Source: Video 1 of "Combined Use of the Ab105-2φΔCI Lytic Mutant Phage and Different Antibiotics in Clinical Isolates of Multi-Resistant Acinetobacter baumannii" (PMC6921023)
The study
The authors deleted the CI repressor gene from a temperate phage (Ab105-2phi) carried by a clinical strain of the bacterium Acinetobacter baumannii. They test the resulting mutant phage, Ab105-2phiΔCI, alone and with antibiotics, against the multi-resistant clinical strain Ab177_GEIH-2000.

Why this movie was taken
It is part of the basic description of how the mutant phage acts on its host. Ab177_GEIH-2000 bacteria were filmed by time-lapse microscopy at 37 °C in an agar slice, after initial adsorption of the phage; no antibiotic is mentioned for this movie. Single panel: a grey transmitted-light image of the bacteria with a green overlay. Green is most likely the extracellular DNA marker the authors used; the dye is not named and the colour is not explained. The printed clock (Acq. Time) runs from 0.2 to 1.1 hours over 341 frames, so roughly 10 s per frame if evenly spaced. Scale bar 10 µm. No untreated control is shown.

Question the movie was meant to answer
What happens to the bacteria, individually and in groups, after exposure to the phage, and does the green signal change, when and where?

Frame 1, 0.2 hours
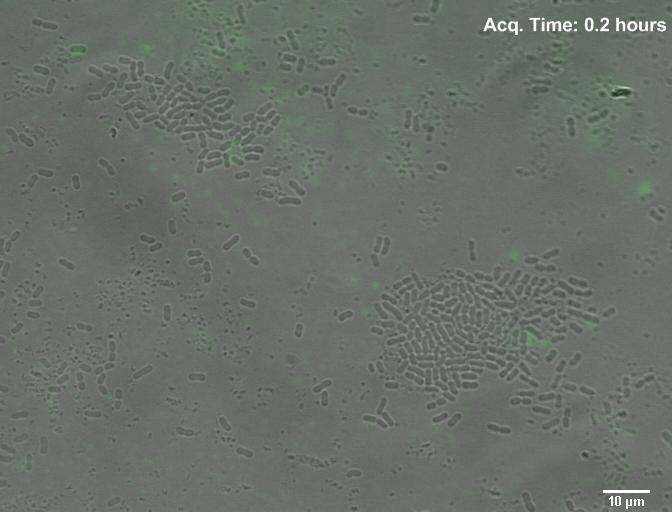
These are *Acinetobacter baumannii* cells, short rods that grow and divide by pinching in two, exposed to a phage that has lost its CI repressor. In temperate phages generally, CI silences the lytic genes and keeps the prophage dormant. Without it, an infecting genome should go straight to replication, virion assembly and holin–endolysin lysis, unless the host blocks it, for example through a resident prophage's own repressor. Phage particles are too small to see here, so infection must be read from the cells' fate. Lysis should turn a sharp-edged rod into a faint ghost or fragments and spill DNA that the probable extracellular DNA marker would report.

At this point most bacteria look intact, with smooth outlines and dense, even contents. Many are constricted or paired end to end, consistent with recent growth and division, and two crowded groups resemble microcolonies or settled aggregates. The population is not pristine, though: granular remnants lie between cells, and the marker is patchy, brightest in a gap on one side of the larger group, where neighbouring cells look indistinct. Some cells have probably already broken open, but whether through early phage lysis, death before filming or handling cannot be told from one frame without an untreated control.

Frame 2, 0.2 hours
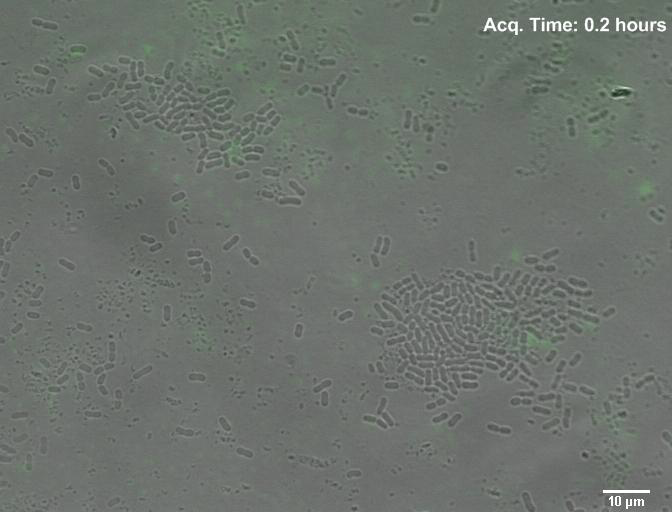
The bacteria hold steady over this short interval, with the clock still at 0.2 hours. In the smaller group and among the scattered rods around it, the same cells keep their positions, sharp outlines and dense contents, and I can make out no clear lysis or completed division. This does not show that the cells are uninfected. In other lytic infections, cells stay outwardly intact through a latent period while phage genomes replicate and virions assemble, and only the final holin–endolysin step breaks the envelope. An unproductive infection would look the same at this stage.

The marker also stays where it was, including in a small gap in the smaller group ringed by intact rods. If it reports extracellular DNA, this is probably material released earlier and held among cells and debris, rather than a fresh burst. The granular remnants likewise persist, so at least part of the damage predates this interval.

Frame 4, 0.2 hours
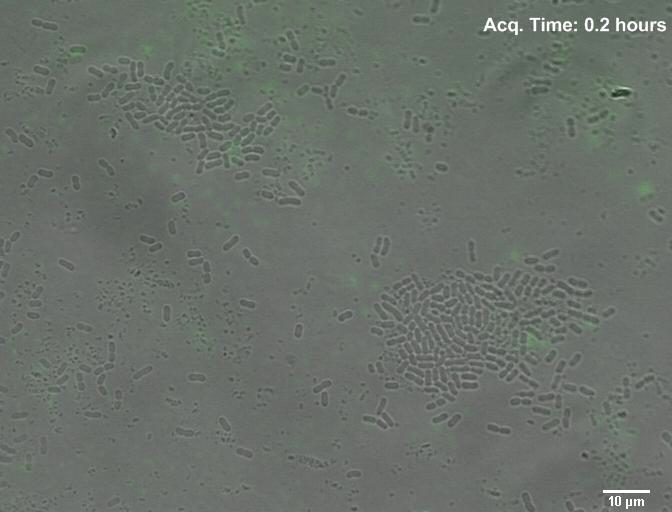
The bacteria show no visible change over this interval, which is probably only about 20 s if frames are evenly spaced. The rods in the smaller group and the scattered pairs below it keep their outlines, contents and constrictions, and the probable extracellular DNA marker stays in the same gap without clearly brightening or spreading.

The two possible outcomes are not equally well tested by so short a window. Growth would be undetectable, because even a fast-dividing *Acinetobacter* elongates by only a percent or so in this time, so the cells could be growing or arrested. Lysis is different: in other phage infections, once holins open the inner membrane and endolysin reaches the wall, a rod can collapse within seconds. The lack of any clear collapse therefore suggests that lysis is not sweeping synchronously through the population now, although cells could still be carrying replicating phage.

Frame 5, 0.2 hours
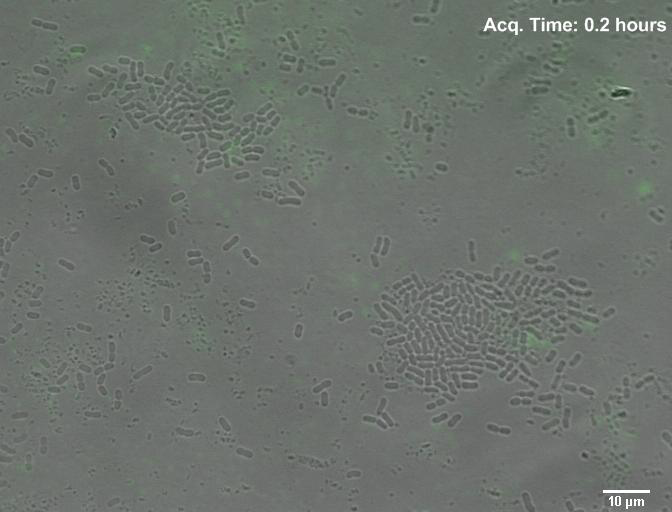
The bacteria again show no visible change. In the smaller group and among the scattered rods below it, each cell keeps its position, outline and dense contents. The constricted pairs have not separated, and the probable extracellular DNA marker stays in the same gap between intact rods.

The fine granular remnants are just as still. Those beside the scattered rods, and the small patch in the open area above the larger group, lie exactly where they were at the start, with only slight changes in sharpness that fit focus. The agar therefore seems to hold fragments as well as whole cells. Such remnants are probably the fixed remains of cells that broke before filming, though their origin is not shown, and no cell is adding to them now.

The cells have therefore kept their envelopes so far. That fits either a latent period, with phage replicating inside, or no productive infection, and this interval cannot separate the two.

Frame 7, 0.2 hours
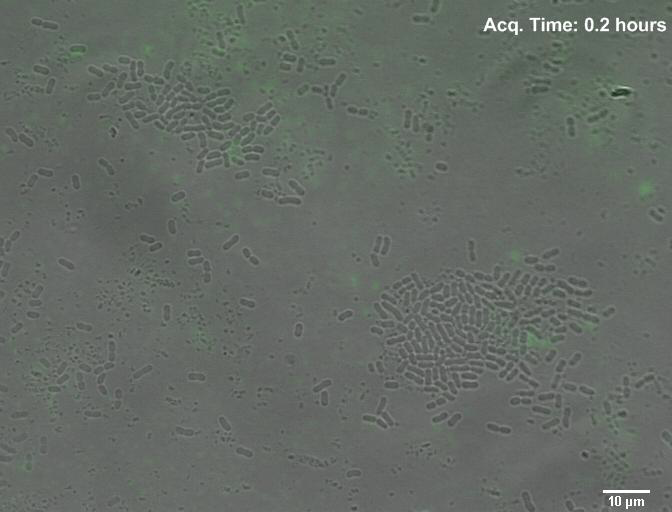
The bacteria still show no visible change. Rods in the smaller group and the scattered pairs below it keep their positions, dense contents and constrictions, so no cell here has clearly lysed or finished dividing. The probable extracellular DNA marker remains in the same gap between intact rods, with no brightening beyond small fluctuations, which argues against a new DNA release there.

The granular remnants below the smaller group and above the larger one look marginally softer, but each grain stays in place, so this is a focus change and not debris dispersing or cells breaking down. Cells and remnants alike are held by the agar, which means that a rod disappearing from its place would be a real loss and not a cell drifting away.

If infection is productive, the surviving cells are probably still in the latent period. The printed clock cannot time that period, because the moment of adsorption is not shown.

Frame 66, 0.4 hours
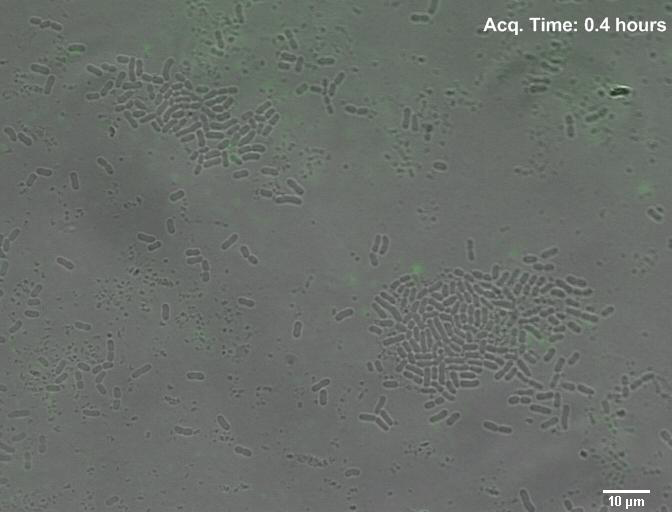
The first cell lysis of the movie has occurred at the upper edge of the larger group. About a minute into this interval, while the clock still read 0.2 hours, a rod with a sharp outline lost its contrast within about 10 s, leaving a faint remnant. The probable extracellular DNA marker appeared at once as a compact spot beyond the rod's outward-facing pole, while its neighbours stayed intact. A burst at one end resembles the sudden polar rupture produced by phage lambda's holin (PMC10865782), so phage lysis is plausible, but a spontaneous death could look similar.

The spot peaked within about 20 s and has since lost roughly half its brightness. The older marker patches and the haze across the field have dimmed too. DNA may be diffusing or being degraded, but fading everywhere also fits dye bleaching.

Most cells remain intact after roughly 10 minutes. A few rods, mainly in and beside the smaller group, look slightly longer, so some probably still grow, but many isolated rods have barely changed. Lysis is therefore still a single, isolated event.

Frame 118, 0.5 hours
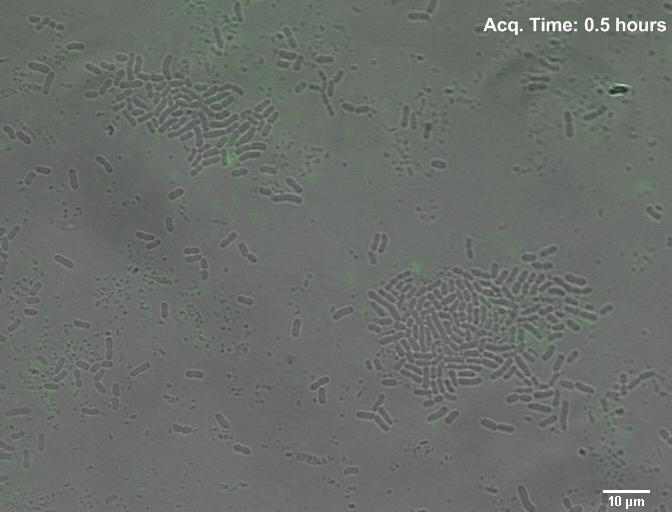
A second cell has broken open, in the gap within the smaller group. A short rod lying in the gap, already tinted by the probable extracellular DNA marker, kept its outline until the last minute of this interval. It then dissolved within about 20 s as the marker there roughly doubled into a compact spot. The spot at the larger group's upper edge did not brighten with it, so a change in focus or illumination is unlikely. Phage lysis is plausible. The earlier tint, though, may mean that this rod was coated with old DNA or was already leaky, so an unrelated death is also possible.

Meanwhile, some survivors keep growing: several rods in the smaller group, along the near edge of the larger group and among the scattered cells are longer, though many isolated rods have hardly changed. Growing cells may be uninfected, resistant or still in the latent period, because in many infections host cells keep elongating while virions assemble. DNA release therefore remains local and unsynchronized.

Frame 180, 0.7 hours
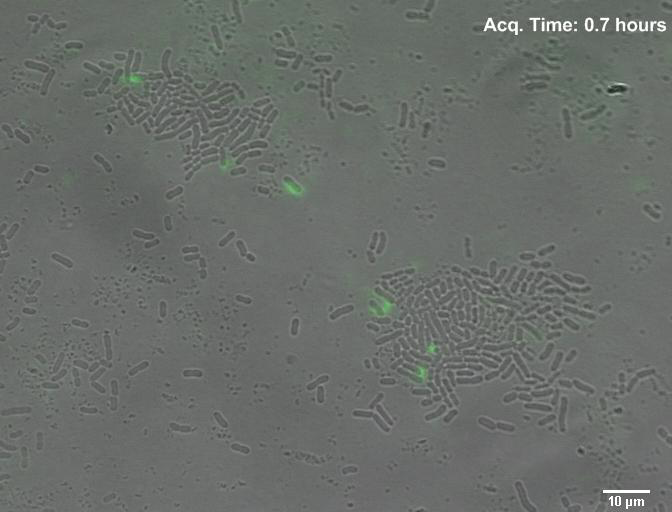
Individual bacteria are now lysing one after another. Inside the larger group, a rod wedged across the ends of its neighbours vanishes within about 10 s and the probable extracellular DNA marker fills its place. Little more than a minute later a rod about 10 µm long at that group's near edge disappears just as quickly, and DNA outlines the two cells it lay between. Almost at the same time, just outside the smaller group, another long rod is replaced by a few granules and the marker rims its shorter neighbour. That survivor keeps a dark outline and interior, so the burst cell's DNA seems to coat it from outside, which supports the extracellular reading.

New DNA also marks the upper edge of the smaller group and a second site deep in the larger one, while older spots have faded.

Losing whole rods among intact neighbours fits holin–endolysin lysis at the end of staggered latent periods, though no control excludes other deaths. The two longest rods among those lost had clearly lengthened beforehand, and many isolated short ones persist, so actively growing cells may be completing the phage cycle sooner.

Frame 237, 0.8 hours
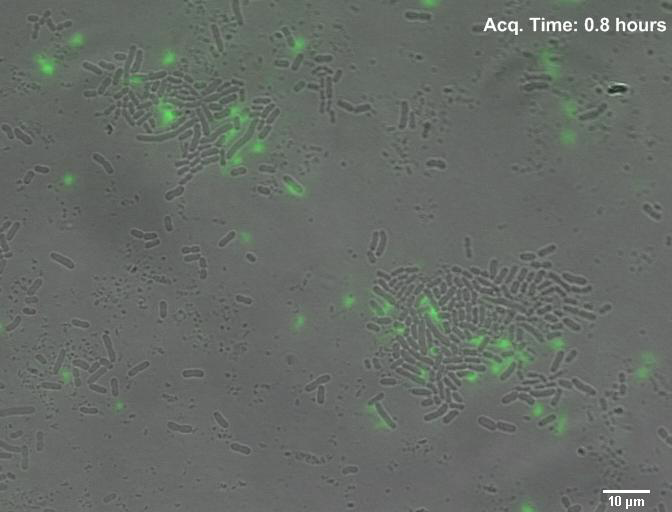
Lysis has now spread from a few cells to many, in both groups and among isolated bacteria, with about 40 new DNA releases in under 10 minutes. Several scattered rods that were intact have vanished, each leaving a cloud of the probable extracellular DNA marker at or beside its former place: two single rods between the groups, a pair beside the smaller group, and the longer cell of a pair whose short partner survives. This one-for-one replacement strongly supports DNA spilling from ruptured cells. Release is abrupt, and most clouds then hold still, probably as chromosomal DNA trapped in the agar. The members of the pair burst about 5 minutes apart, so contact does not synchronize them.

The surge fits many first-round infections reaching the end of similar latent periods, as expected without CI, though lack of a control leaves other deaths possible. In the smaller group, lost cells leave DNA-filled gaps and survivors have shifted around them.

The isolated rods that burst are ones that had been growing: one single rod and both members of the pair had lengthened from under 4 to about 6 µm. Short rods nearby that never lengthened are still intact. This strengthens the link between growth and lysis, although a few very long cells persist.

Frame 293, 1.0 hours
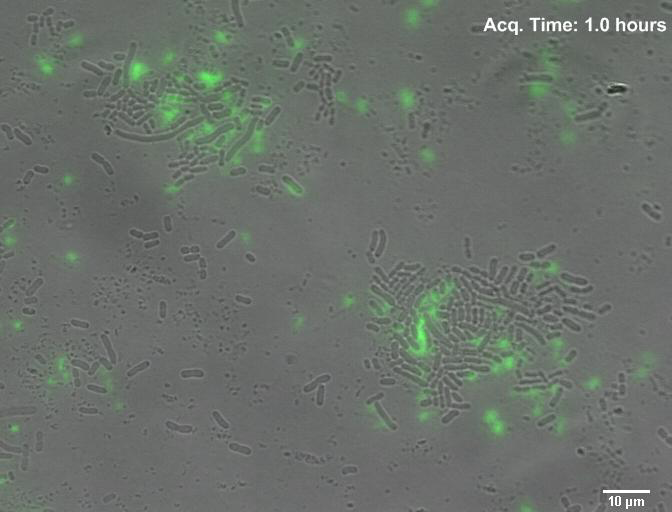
Lysis continues through both groups and among scattered cells, and joined cells do not follow one rule. In the pair below the larger group, one rod bursts into a cloud of the probable extracellular DNA marker while its partner stays sharp-edged for almost 5 minutes. The partner then vanishes within about 10 s and adds a second lobe. Nearby, two rods joined end to end in a curved chain each form a constriction, showing that division was still under way, and then both disappear in the same 10 s, leaving diffuse DNA. Such abrupt loss fits holin-triggered lysis. Lambda lysis times also vary between cells (PMC3166277), so close timing in one pair could be inherited infection or chance.

Inside the larger group, DNA forms a bright arc where long rods lay, and neighbouring cells have shifted, probably as pressure relaxes. In the smaller group, one of two parallel rods is replaced by DNA, while a curved filament lengthens from about 14 to 20 µm without visible division, so its envelope synthesis continues.

Many isolated short rods remain almost unchanged. They may be uninfected, resistant or too metabolically inactive to support phage replication. New bursts could include second-round infections, but the movie cannot separate these from late first-round lysis.

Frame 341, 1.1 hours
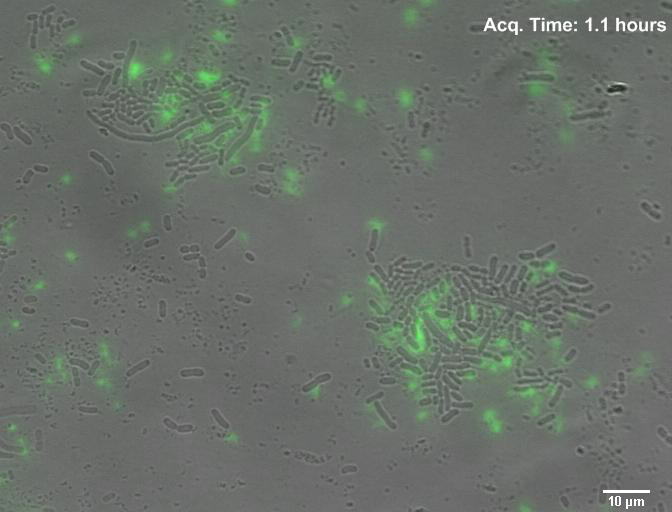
Lysis is still removing cells as the movie ends, among isolated rods and at the edge and interior of the larger group. Of two parallel rods above that group, one disappears within about 10 s, and its DNA marker gathers beyond one pole, suggesting a local envelope break that ejects the chromosome. Its neighbour stays intact, so even touching cells keep separate lysis schedules. Two of three clustered rods between the groups have also gone, leaving faint DNA.

Beside the smaller group, a rod long rimmed by the marker collapses into a diffuse cloud. It is probably the coated survivor noted at 0.7 hours, and its delay would fit either late first-round lysis or infection by a neighbour's progeny. DNA-filled gaps widen in the larger group as survivors reorient.

The overall course, a quiet period followed by abrupt, staggered bursts with local DNA release, fits productive phage infection. Many rods remain intact, though, so killing is incomplete here, and no untreated control excludes other deaths.

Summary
*A. baumannii* rods exposed to a phage lacking CI passed through a nearly quiet period, then lysed abruptly and out of step. In temperate phages generally, CI silences the lytic genes; without it, infection should proceed to replication, assembly and holin–endolysin lysis. At 0.2 hours most rods were intact, among fixed debris and faint older DNA marker. One rod burst within about 10 s while the clock still read 0.2 hours, and a second broke open near 0.5 hours. From 0.6 hours whole rods vanished one after another. About 40 new releases followed between 0.7 and 0.8 hours, and bursts continued to 1.1 hours.

In the kymograph line through the smaller group, marker appears in steps near frames 165, 249 and 272 (about 0.6, 0.9 and 0.9 hours). At the last step, the edge of a bacterium that had been slowly advancing disappears just as marker appears, so this cell probably grew until it burst. Many rods remained intact, and some became very long.

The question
The movie answers this partly. It clearly shows that individual bacteria disappear abruptly, often within about 10 s, and are replaced by local marker. Joined cells may burst together, as in one chain, or minutes apart, as in two pairs. Within groups, lysis leaves DNA-filled gaps and survivors shift. The older marker fades at first, with isolated new spots at 0.2 and 0.5 hours, then marker increases strongly from 0.7 to 1.1 hours at sites of cell loss. The 0.2, 0.8 and 1.1 hour frames and the kymograph steps show this best.

Phage lysis is the likeliest cause, but without an untreated control, visible phage or a known adsorption time, the movie cannot prove it or measure the latent period. Two other *A. baumannii* phages have latent periods of 21 and 27 minutes (PMC4128745), so late bursts could include a second round. The marker's identity is also inferred.

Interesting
1. Some bacteria elongate without visible division. One rod in the smaller group grew from about 5.5 µm at 0.4 hours to a smooth filament of about 27 µm at 1.1 hours, doubling in length roughly every 20 minutes. Growth thus continued while division did not. Phage-encoded division inhibition or an SOS response is possible. Elongation: confident; cause: low confidence. Test with membrane and FtsZ labels, uninfected controls and a *recA* mutant.

2. Growth goes with lysis. Of 21 isolated rods that lengthened by more than 15% in the first part of the movie, 17 were gone by the end; of 18 that lengthened by 10% or less, 15 remained. Low metabolism might block phage replication, but poor adsorption, resistance or prior death would look similar. Association: fairly confident, in a small sample; cause: unknown. Test with labelled phage, a viability dye, and regrowth and re-challenge of survivors.

3. Released DNA stays near its source: the kymograph's last band does not widen over about 11 minutes. Agar or debris may trap chromosomes, which could then shape phage spread or gene uptake. Retention: confident; function: speculative. Test with DNase, a second DNA dye, different agar concentrations, and phage-spread or transformation assays.

